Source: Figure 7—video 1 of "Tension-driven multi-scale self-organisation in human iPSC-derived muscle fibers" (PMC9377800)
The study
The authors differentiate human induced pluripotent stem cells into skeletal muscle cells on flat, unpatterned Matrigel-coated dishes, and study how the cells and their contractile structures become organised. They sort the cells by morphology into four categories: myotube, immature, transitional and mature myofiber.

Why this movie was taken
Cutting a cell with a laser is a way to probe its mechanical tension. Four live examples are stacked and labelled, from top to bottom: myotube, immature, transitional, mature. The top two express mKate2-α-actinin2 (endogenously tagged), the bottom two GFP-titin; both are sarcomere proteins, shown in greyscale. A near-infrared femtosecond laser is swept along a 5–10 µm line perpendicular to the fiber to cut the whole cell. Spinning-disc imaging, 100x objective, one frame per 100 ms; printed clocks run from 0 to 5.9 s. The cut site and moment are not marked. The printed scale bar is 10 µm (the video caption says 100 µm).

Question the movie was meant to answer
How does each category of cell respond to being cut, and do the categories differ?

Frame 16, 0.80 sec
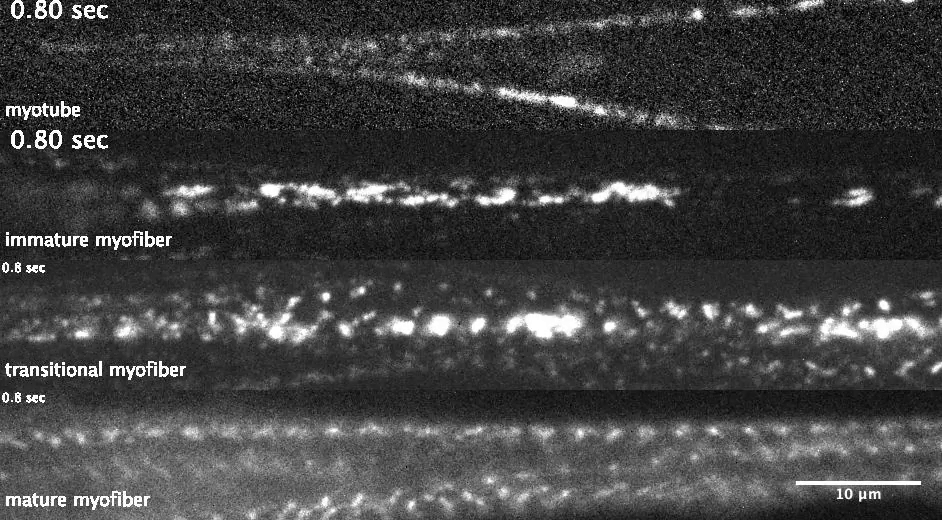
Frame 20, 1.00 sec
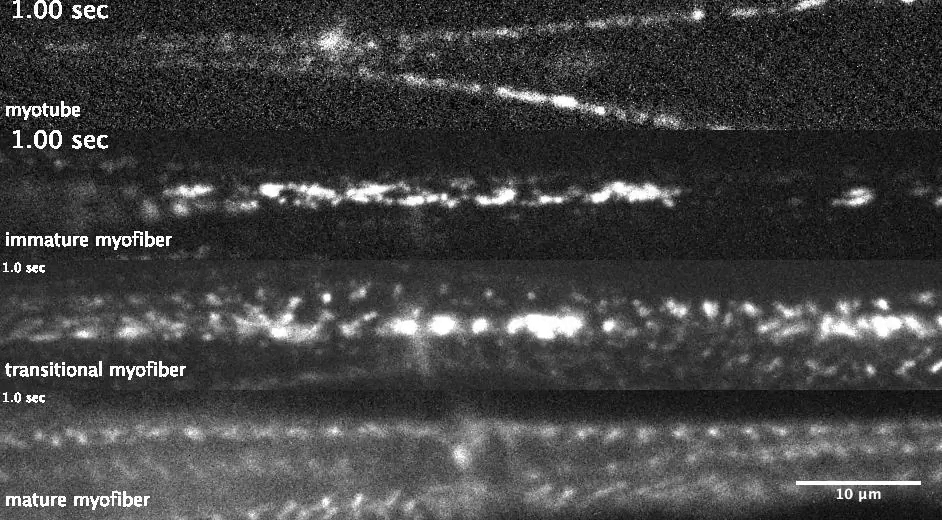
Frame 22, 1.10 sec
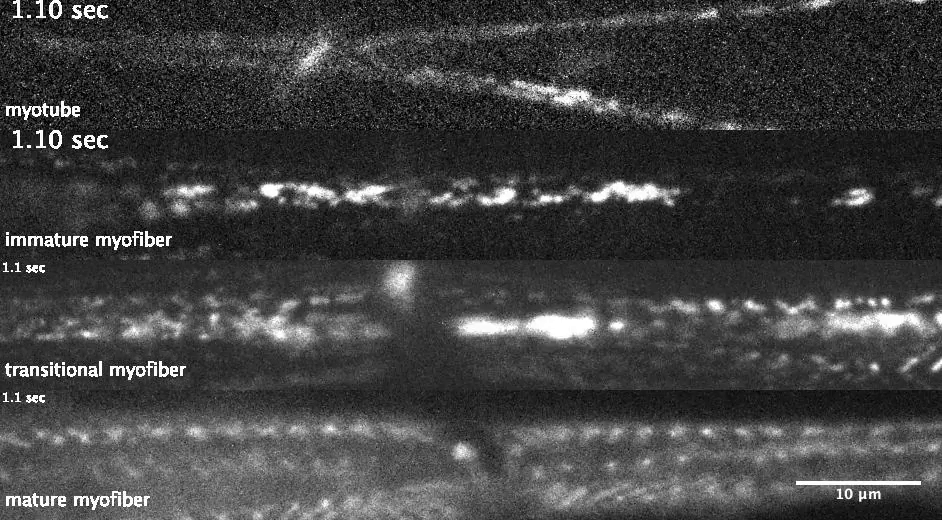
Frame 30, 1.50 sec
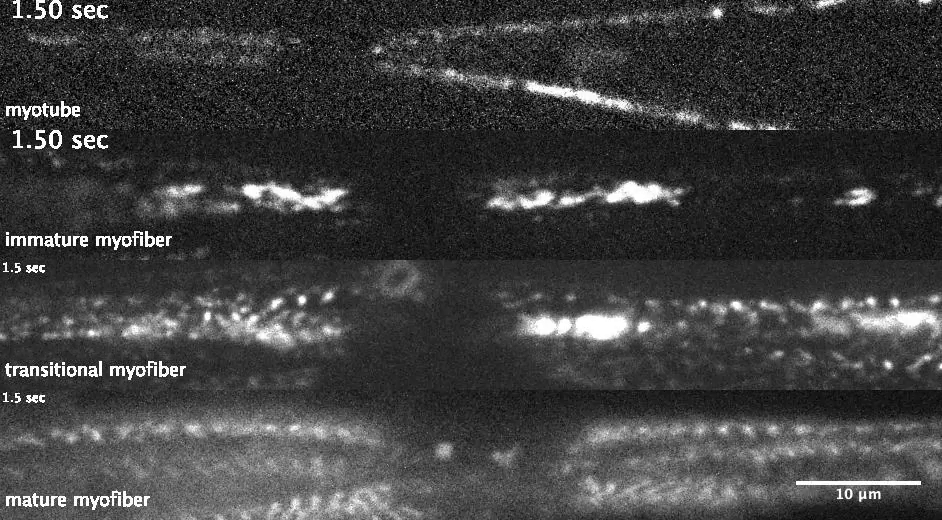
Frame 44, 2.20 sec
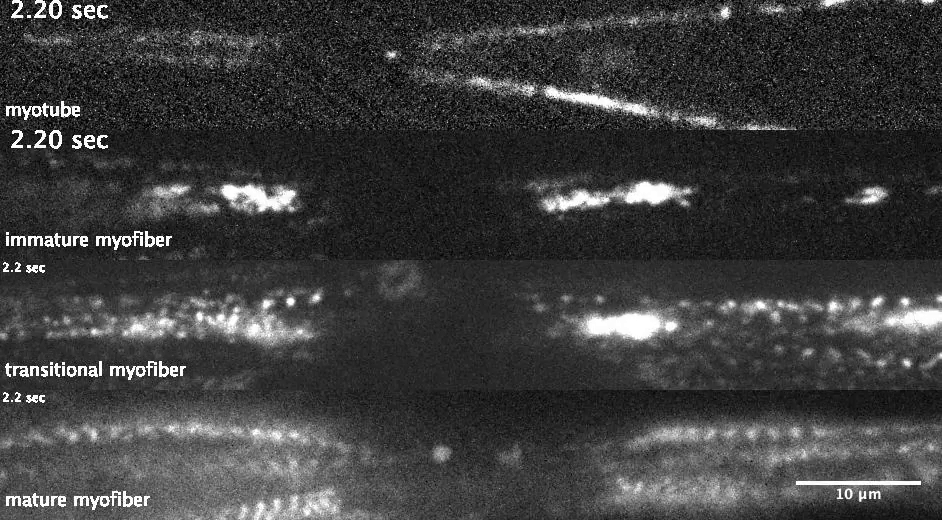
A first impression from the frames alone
Distant sarcomeres are drawn toward the wound before the fiber retracts, so the cut appears to trigger contraction. Seen: just after the hit, titin rows on both sides travel toward the wound (earlier notes: about 1.4 µm on one side and almost 3 µm on the other by 1.5 s) while the cut ends beside the gap retract. Spacing near the wound closes. The distant rows then stop or turn back by about 2.2 s. Release of stored tension should move material only away from a cut. Inference: a contraction starts at the wound within 100-200 ms, pulls on still-attached neighbours, then spreads past them. Local calcium entry is plausible but not measured. If so, gap opening in an excitable fiber does not report resting tension alone. A cavitation bubble collapsing and sucking tissue inward is an alternative, but it should be briefer than the 0.4 s of inward travel.

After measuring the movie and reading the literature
Cut muscle fiber contracts, pulling distant sarcomeres inward
In one mature human muscle fiber cut by laser, sarcomeres 16-36 µm away on both sides slid 0.3-2.3 µm toward the wound before turning back, which release of stored tension alone cannot easily explain and which fits a contraction set off near the wound.

What cannot be tested comes first: there is no myosin block, calcium control or calcium reporter, so the trigger is inferred.

A taut fiber that is cut should spring apart. In the one mature fiber of this movie the wound edges retract at once, but rows farther out on both sides slide toward the wound, stop and turn back. All 15 tracked top-row spots beyond 16 µm do this, from 0.3 µm near to about 2 µm at 33-36 µm, with the turn coming later farther away. Two window-matching methods agree in direction, and the sides move oppositely, so drift is excluded. Near sarcomeres shorten first; those 30-34 µm away follow 0.3-0.6 s later. Spacing ends at 1.4-1.9 µm, shorter than relaxed muscle usually rests.

In a simple chain model, passive release and uniform activation never move far material inward. A spreading activation does, but so does a stationary twitch that is stronger near the wound. I therefore keep 'contraction set off near the wound' (about 0.85) and hold 'a travelling front' at even odds. Stretching of outer sarcomeres before they shorten passes a noise test in only 3 of 7 far intervals, and constant speed is not the best fit.

Repeats are limited. Of nine cells in three movies, two show the motion clearly: this fiber and the transitional fiber of video 2, where far rows travel up to 4 µm. The main transitional fiber shows it weakly on one side. The video 2 mature fiber, labelled as contracting by the authors, does not show it on its testable side. Three point cuts and the immature fiber do not; the myotube is too noisy. So inward travel is one form of the response, not a rule for mature fibers.

The phenomenon is known. The source reports contraction after ablation in about 0.7 of transitional and 0.8 of mature fibers, and excludes contracting cells from recoil fits. In fly muscle, a laser lesion draws both fiber ends inward with a calcium rise.

What is left is narrow. This fiber is printed as the mature recoil example, and its inward-bending lines are visible in Figure 7A without comment. I found no explicit criterion for contraction beyond 'jerky motions', and cannot tell whether this fiber entered the velocity plot. If it did, that value would mix stored tension with active shortening. Other cells' values were not examined.

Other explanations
1. Graded, non-travelling twitch stronger near the wound: a contraction too, so a rival only to the spreading claim; fits in most model settings. About 0.35-0.4, inside the 0.85 for contraction.
2. Passive recoil alone: outward only in all usable settings; contributes at edges. About 0.03.
3. Uniform whole-fiber twitch with a free cut end: outward only. About 0.03.
4. Spontaneous twitch coinciding with the cut: these fibers do twitch (source); start within 0.1-0.2 s and two-sided symmetry argue against. About 0.05.
5. Cavitation collapse or inflow: should fade with distance and be over within about a frame; travel grows with distance and lasts 0.3-0.8 s. Not tested directly. About 0.03.
6. Stage or focus shift: opposite-signed, graded motion. About 0.01.

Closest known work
PMC5399620 (Weitkunat 2017, opened), nearest: laser nano-lesions of Drosophila abdominal muscle at 46 h make both fiber ends move inward, with a calcium rise measured by GCaMP; at 40 h calcium rises without contraction. Same: a laser lesion triggers contraction that draws distant parts inward. Differs: fly, no visible rupture, fiber ends rather than sarcomeres tracked, no onset spread in passages read.
PMC9377800 (source, opened): same contraction as a category, same calcium suggestion; uses this fiber as the recoil example.
PMC12143780 (abstract only): local end-plate contraction stretches neighbouring frog muscle; different trigger and speed (5 m/s).
PMC2324058 (abstract only): femtosecond laser evokes calcium waves in non-muscle cells.
PMC8177425, PMC6403391 (abstracts only): femtosecond Z-disc ablation in cardiomyocytes.
Left as new: sarcomere-resolved inward travel with distance-graded onset, in the fiber printed as a recoil example.

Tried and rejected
Withdrawn: 'only a travelling front fits' (contradicted by) and 'six outer intervals pre-stretch' (3 of 7 pass the noise test). Video 2 mature fiber was called suggestive at first; better matching found no inward motion on the right and could not test the left. Rejected: panel drift, passive recoil, uniform twitch. Discarded as unreliable: tracks near labels, scale bar, wound edges and in the myotube; one video 2 left window that locked onto the label (zero motion) although the spot itself visibly moves. Lower mature row not tracked because labels overlay it. Low-drag model runs diverged. Video 3 left-side drift has matching same-direction motion on the right, so was not counted. A second abrupt movement near 2.7 s in the mature panel was not pursued.

